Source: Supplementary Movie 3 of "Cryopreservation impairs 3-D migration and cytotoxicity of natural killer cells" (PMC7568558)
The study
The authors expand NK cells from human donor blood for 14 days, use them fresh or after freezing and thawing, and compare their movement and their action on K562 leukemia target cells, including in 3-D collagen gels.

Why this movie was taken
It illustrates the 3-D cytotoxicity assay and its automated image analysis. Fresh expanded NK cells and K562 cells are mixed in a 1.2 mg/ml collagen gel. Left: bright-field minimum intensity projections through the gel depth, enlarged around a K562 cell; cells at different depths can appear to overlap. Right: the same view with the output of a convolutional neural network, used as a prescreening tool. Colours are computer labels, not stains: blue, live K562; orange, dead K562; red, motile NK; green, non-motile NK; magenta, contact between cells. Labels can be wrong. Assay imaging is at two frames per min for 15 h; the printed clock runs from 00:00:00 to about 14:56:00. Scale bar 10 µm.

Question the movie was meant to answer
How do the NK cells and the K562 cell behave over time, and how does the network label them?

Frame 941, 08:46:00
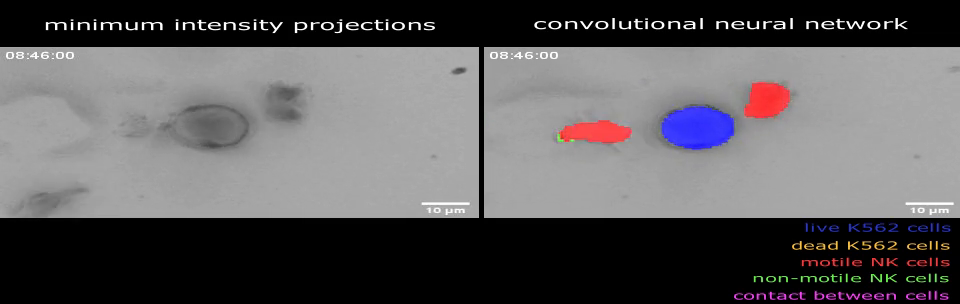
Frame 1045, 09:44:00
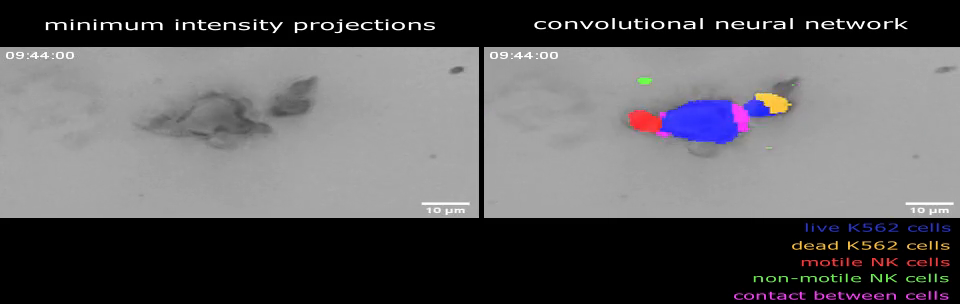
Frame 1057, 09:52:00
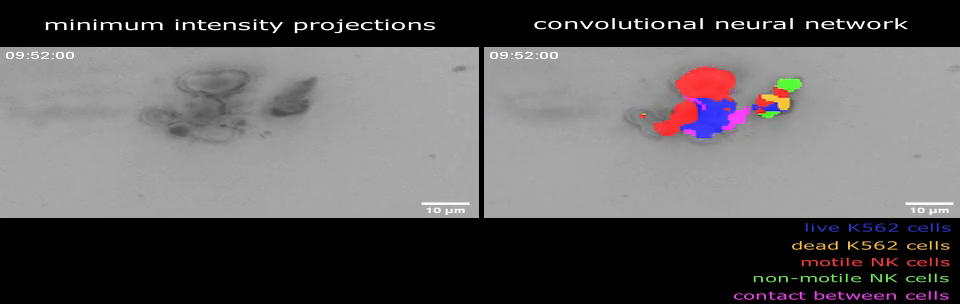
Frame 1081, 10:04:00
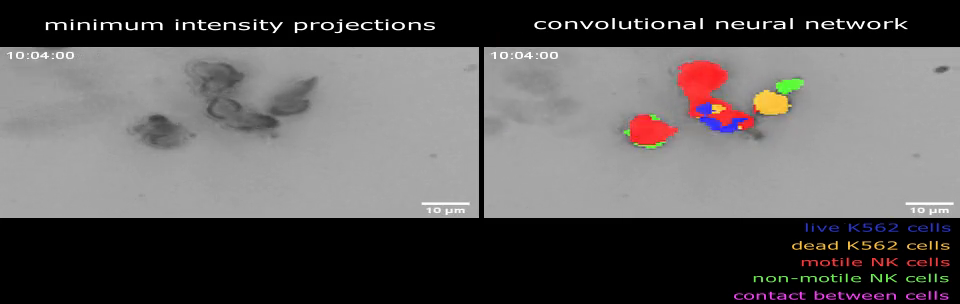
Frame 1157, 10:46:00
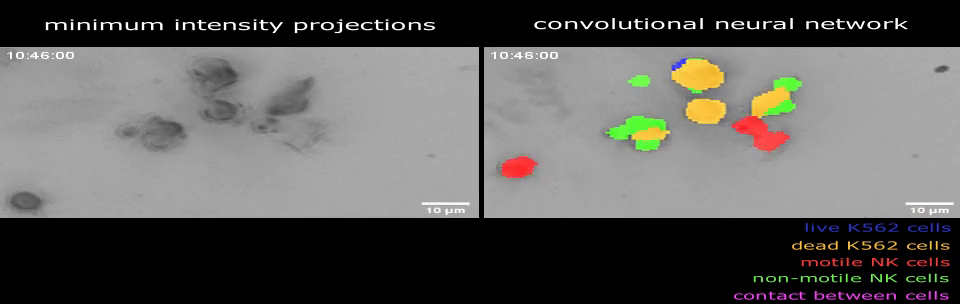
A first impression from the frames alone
A second, out-of-focus object may lose its outline in the same half hour as the target collapses. From 00:00 to 09:22 the arc and its pale interior keep their place, with flickering contrast. At 09:44 the arc is ragged, at 09:48-09:52 it is a smear or dark band, and from 10:04 to the end only a diffuse cloud remains. The notes call this area pale, empty gel and never explain its permanent change. Its size and lens-like look would fit a second K562 cell at another depth (inference). If so, two neighbouring targets may have died almost together, by one NK group or by some shared local event. A focus or z-range change is the main rival. It matters because it could also have altered how the target looked.

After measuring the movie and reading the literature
Second dying cell may be an optical ghost
A faint ring beside one leukemia cell breaks up in the same minutes as that cell dies; it may be a displaced, blurred image of the same cell rather than a second victim, but this movie cannot settle which.

What cannot be shown comes first. No z-stack exists for this movie, and the strictest pattern test did not confirm the explanation I prefer.

A K562 cell is attacked from about 08:46 and falls apart around 09:44-10:04. The first reader noticed that a large pale ring to its left loses its outline in the same half hour, and suggested a second K562 cell at another depth.

The change is real in this single case. In frames of similar focus, the ring matches its early shape at 0.96-0.97 for six hours, slips to about 0.7 while NK cells sit on the target, falls to 0.43 and 0.31 between 9.7 and 9.9 h (three frames), and never recovers in the 90 later frames from 10.1 h. Earlier flicker is z-scan jitter; the final loss is not. The ring becomes mottled at 09:38-09:42, as the target first blebs.

Such timing is suspicious. About 8% of targets in the field of Fig 4c die over 15 h (read by eye), so an independent neighbour dying within ten minutes would be rare. Either a cause is shared, or both images show one cell. By eye, in six frames (1072-1105) the left patches are arranged like the target's fragments: a blob on top, a chain down and right, a clump at lower left. The fragments correlate with the patches at 0.45-0.70, but only at 0.14 with the earlier ring and -0.09 with empty gel.

Against this, once the brightness gradient is removed the correct orientation wins in only 58 of 182 frames, while a 90-degree turn wins 66. A synthetic ghost was recognised in 37 of 37 frames, so a clean copy would have been found. Left frames do not fit the target of their own time best, and frame-to-frame changes did not match. A strongly defocused image need not be a clean copy, but I have not tested that.

In Movie 1, rings stand to the left of 2 of 11 inspected K562 crops; 9 have none, and 2 rings stand alone. So rings can also come from something other than a visible partner, perhaps a cell outside the scan.

I put a displaced second image at about 55%, two cells dying together at about 25%, and overlying blur or debris at about 12%. The optical cause, tilted light or reflection in a deep scan with darkest-pixel projection, is inference.

The passages, figures and supplements viewed do not mention the ring. In PMC1828617, no single NK cell was seen to kill two targets at once. The authors' z-position map could decide.

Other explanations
A. Two neighbouring K562 cells die together from one NK group or local event (first reader): about 25%. For: cell-like size and ring; rings without partner in Movie 1 suggest that out-of-range cells make such rings; orientation test does not favour a copy. Against: no NK cell is clearly seen attacking the ring; by-eye layout likeness; rarity of coincidence. Fig 4c read by eye gives about 21 of about 252 targets killed in 15 h, so an independent neighbour within ±10 min has about 0.2% chance (my estimate); shared attack would raise it.
B. Blur or debris from the target's fragments, or NK cells at other depths, covering an unchanged ring: about 12%. For: dark patches lie where fragments spread nearby. Against: patches are separate from the fragments, and the ring is mottled at 09:38-09:42 before fragments travel.
C. Unrelated change of an out-of-range object at that time: about 5%.
D. Focus or z-range step: about 2%; explains the earlier flicker, but the speck alternates in both periods.
E. Display, compression or repeated frames: under 1%; CNN panel agrees; 9-13% near-identical neighbours.

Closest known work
PMC1828617 (opened, passages) is the nearest paper opened besides the source: NK cells kill targets serially, and the authors state they never saw simultaneous killing of two or more targets by a single NK cell. Same topic as the first reader's reading; differs in 221 targets, culture chamber without gel and dye readout. It cites work on CTL killing several targets simultaneously (not opened). PMC7568558 (source, passages): same movie, one killing; ring not mentioned in passages read. PMC8410835 (abstract only): additive CTL hits on a target. PMC11831467 (abstract only): feature displacement under oblique bright-field light used to track drift, the optical principle I invoke. Left as new: nothing established; only a caution that a faint ring can change together with a dying cell in such projections. Searches in checks found no report of it.

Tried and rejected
Lasting focus change: rejected by speck gating. Layout tests, all results: free search, unrotated 0.42-0.48, mirror 0.45-0.48, upside-down and 180-degree 0.13-0.28; eight orientations on 4 single frames, unrotated best in 3 (0.50, 0.71, 0.65), mirror best in 1; fixed offset without gradient removal, unrotated median 0.56-0.72 but mirror 0.52-0.70, a result partly due to a shared top-to-bottom brightness gradient; gradient removed, unrotated best in 58 of 182, 90-degree in 66 of 182. Frame differences: unrotated 0.13, mirror 0.13, upside-down 0.05. Residual matching: unrotated 0.18 with broad lag peak, upside-down 0.26 at search edge; at the ring-predicted offset only about 0.04 to -0.02, below its shifted-time null maximum of about 0.10. Time-window matrix: no preference for matched time, except the 1057-1066 window (0.68 against 0.44-0.48). The first version of this report gave the ghost 78%; a check lowered it.

